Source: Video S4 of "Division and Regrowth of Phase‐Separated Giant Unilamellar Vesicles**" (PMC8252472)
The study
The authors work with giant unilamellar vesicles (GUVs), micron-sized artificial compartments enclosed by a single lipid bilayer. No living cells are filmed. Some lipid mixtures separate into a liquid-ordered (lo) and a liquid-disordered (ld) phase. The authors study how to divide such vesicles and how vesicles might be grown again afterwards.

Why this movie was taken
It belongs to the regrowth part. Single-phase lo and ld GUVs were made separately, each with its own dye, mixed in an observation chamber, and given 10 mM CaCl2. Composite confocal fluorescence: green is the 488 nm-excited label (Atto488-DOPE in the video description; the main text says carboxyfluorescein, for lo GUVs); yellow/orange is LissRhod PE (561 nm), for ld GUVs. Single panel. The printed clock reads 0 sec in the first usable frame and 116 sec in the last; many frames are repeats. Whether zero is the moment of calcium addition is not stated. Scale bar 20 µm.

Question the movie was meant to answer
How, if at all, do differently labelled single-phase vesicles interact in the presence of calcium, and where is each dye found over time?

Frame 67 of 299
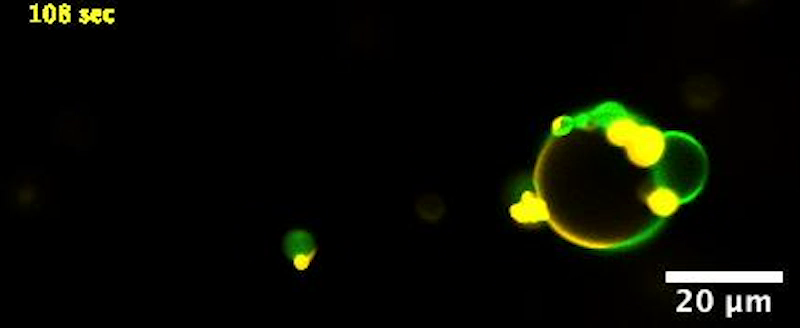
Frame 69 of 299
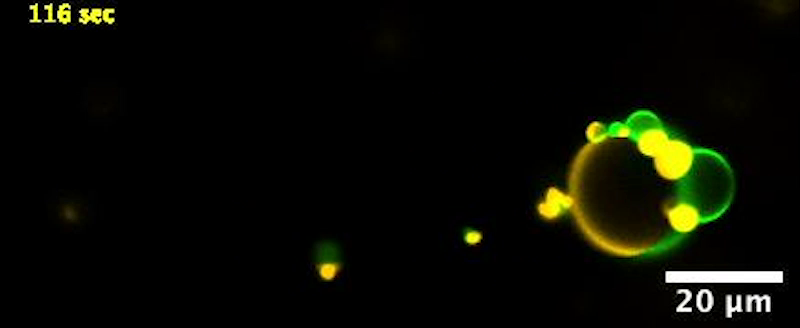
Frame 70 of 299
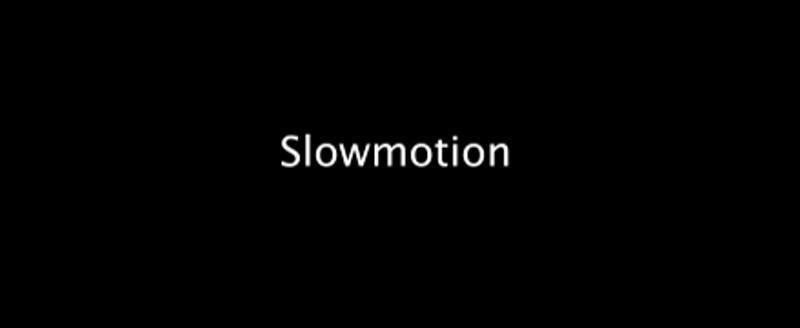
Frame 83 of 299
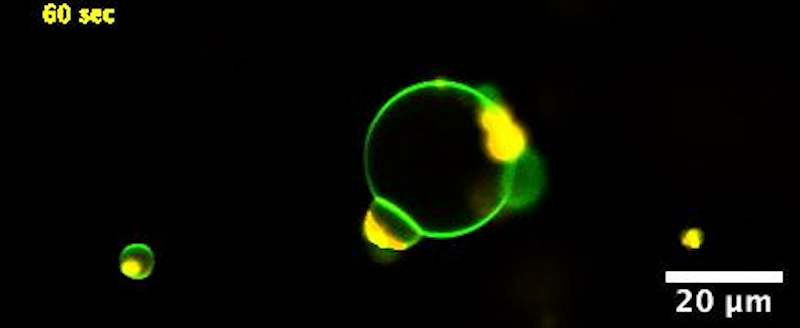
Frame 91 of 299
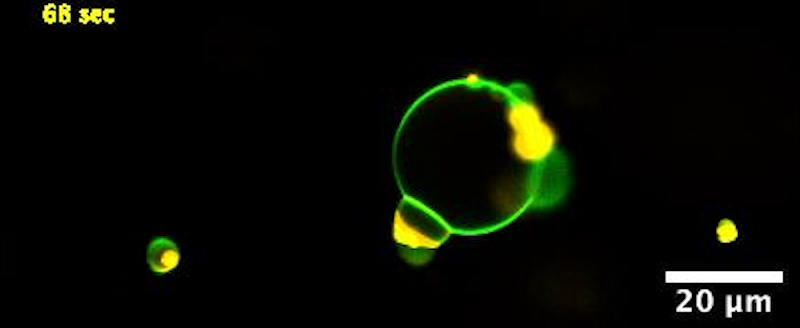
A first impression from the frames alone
The front of acquired lipid stops and sharpens instead of blurring. Seen: from 104 to 116 s the border at the base stays nearly fixed and narrows from roughly 8 to about 4 µm, after the dye had advanced about 10 µm within 4 s. Established: free diffusion broadens a front with time. Inference: the incoming ld lipid condenses into a domain within the lo vesicle, so the product is a phase-separated vesicle, not a uniformly enlarged lo one. This bears on regrowth, since growth by this route could restore the two-phase state that division uses. The moving focal plane could also cut the border at a different angle.

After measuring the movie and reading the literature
Acquired lipid stays in a bounded patch
In the one membrane-merging event filmed, red lipid spreads over a green vesicle within seconds and then stays in a patch whose edge does not blur for 12 seconds, which fits the two-phase product the authors already report; the apparent sharpening may only be a focus effect.

What cannot be said comes first. No order-sensitive dye, FRAP, z-stack or contents marker exists here, and there is one event (1 vesicle, 1 movie) with four exposures after the front formed. The sharpening claim was tested and did not hold up. Within a single exposure, the front's fitted width runs from 9 µm on the inner side of the blurred rim to 3 µm on the outer side, as large as the change over time, and its position shifts 14-20 degrees. On the outer side there is no trend from 104 to 112 s. Unmixed green shows none, nor does the opposite front. Meanwhile the vesicle's cross-section shrinks and its rim thickens. An obliquely cut border with a changing section is the likelier cause of the narrowing.

What is seen is this. A large green vesicle carries several docked vesicles. Between 96 and 104 s one of them, at lower left, passes red label into the large membrane over its left side and base. On the rim ridge the red front is about 12 µm wide at 100 s, then 6.8, 4.8, 5.3 and 4.2 µm. It does not broaden, whereas free diffusion at 0.5-1 µm2/s would give 11-14 µm. Its position holds within about 1 µm for 8 s, then moves 2 µm. Red stays near bleed level beyond it, and green falls strongly behind it, although energy transfer may add to that loss.

Two membrane regions that do not intermix during these 12 s is therefore the best reading. That they are liquid-ordered and liquid-disordered is inferred. The stated donor lipid is mostly DPPC with cardiolipin, so slow or gel-like membrane remains a rival. 'Condenses' implies mixing and then demixing, which was not seen. The border is wider than settled borders in Video S1 (28 measurements, one vesicle, median 0.7, maximum 2.7 µm).

The biological inference belongs to the source: the movie is titled as restoring phase separation, and Figs 5, S14, S15 and S18 show two-phase products (S19, a check, is a control). PMC10257014 independently fused ld and lo vesicles and verified two phases with Laurdan. What is left as new is a brief, single-event non-broadening front. I score it low.

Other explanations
1. Oblique optical section, with drift, rotation or shrinkage, produces the apparent narrowing. About 60% for narrowing after 104 s; about 10% for absence of broadening. For: width and position vary across the rim within one exposure as much as over time, and radius, lumen and thickness change. Against: steepening 104 to 108 s occurs with little change in radius. Not proven without z-stacks.

2. Slow, gel-like or calcium-condensed incoming membrane, with no liquid-liquid separation. About 20%. For: the stated ld mix is 74% DPPC and 20% cardiolipin; DPPC is gel at room temperature (established). Against: the authors cite work giving an ld phase at this cardiolipin content, and label covered about 10 µm of rim within about 4 s, though flow could carry it.

3. Tension-driven inflow that ends when supply ends; the front is steep because it is advected. About 20%, compatible with the main explanation. For: the arc still extends by 116 s on the opposite side.

4. Atto488-to-rhodamine energy transfer exaggerates green loss. Plausible, untested; does not explain absence of red beyond the border.

5. Pinning by a neighbouring body: unlikely at the base (front is 7-10 µm away), possible on the opposite side at 116 s.

6. Hemifusion instead of full fusion: undecidable here, no contents marker. The paper says hemifusion is frequent and full fusion rare.

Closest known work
Nearest independent: PMC10257014 (opened, passages). Silica nanoparticles fuse ld DOPC GUVs with lo DPPC:cholesterol GUVs; real-time confocal shows products remaining phase separated, Laurdan shows two orders, and hemifused pairs form asymmetric domains. Same: ld plus lo fusion gives a two-phase vesicle. Differs: fusogen, lipids, dyes; no front width in the passages read.
PMC8252472 (source, opened): same experiment and conclusion; no front kinetics.
PMC13507246 (opened in part): calcium-driven GUV lipid mixing by Atto488/Atto633 FRET, often without pore opening; bears on the hemifusion rival.
Left as new: only the 12 s non-broadening of one front in one event, a detail of a reported outcome.

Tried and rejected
Logistic R fit at 100 s: unstable. Slow-motion frames as replicates: duplicates. Green-label budget: unmixed green in the cluster falls 909 to 718 thousand units while section and saturation change, inconclusive. Opposite front as a second sample: no narrowing, and not fittable at 116 s when it meets a docked body. S2 and S3 as controls: brightfield overlays with one membrane label, not used. A first S1 control with few fits was replaced by 28 borders, still from one vesicle. Searches for front kinetics: no match, open-access titles and abstracts only.

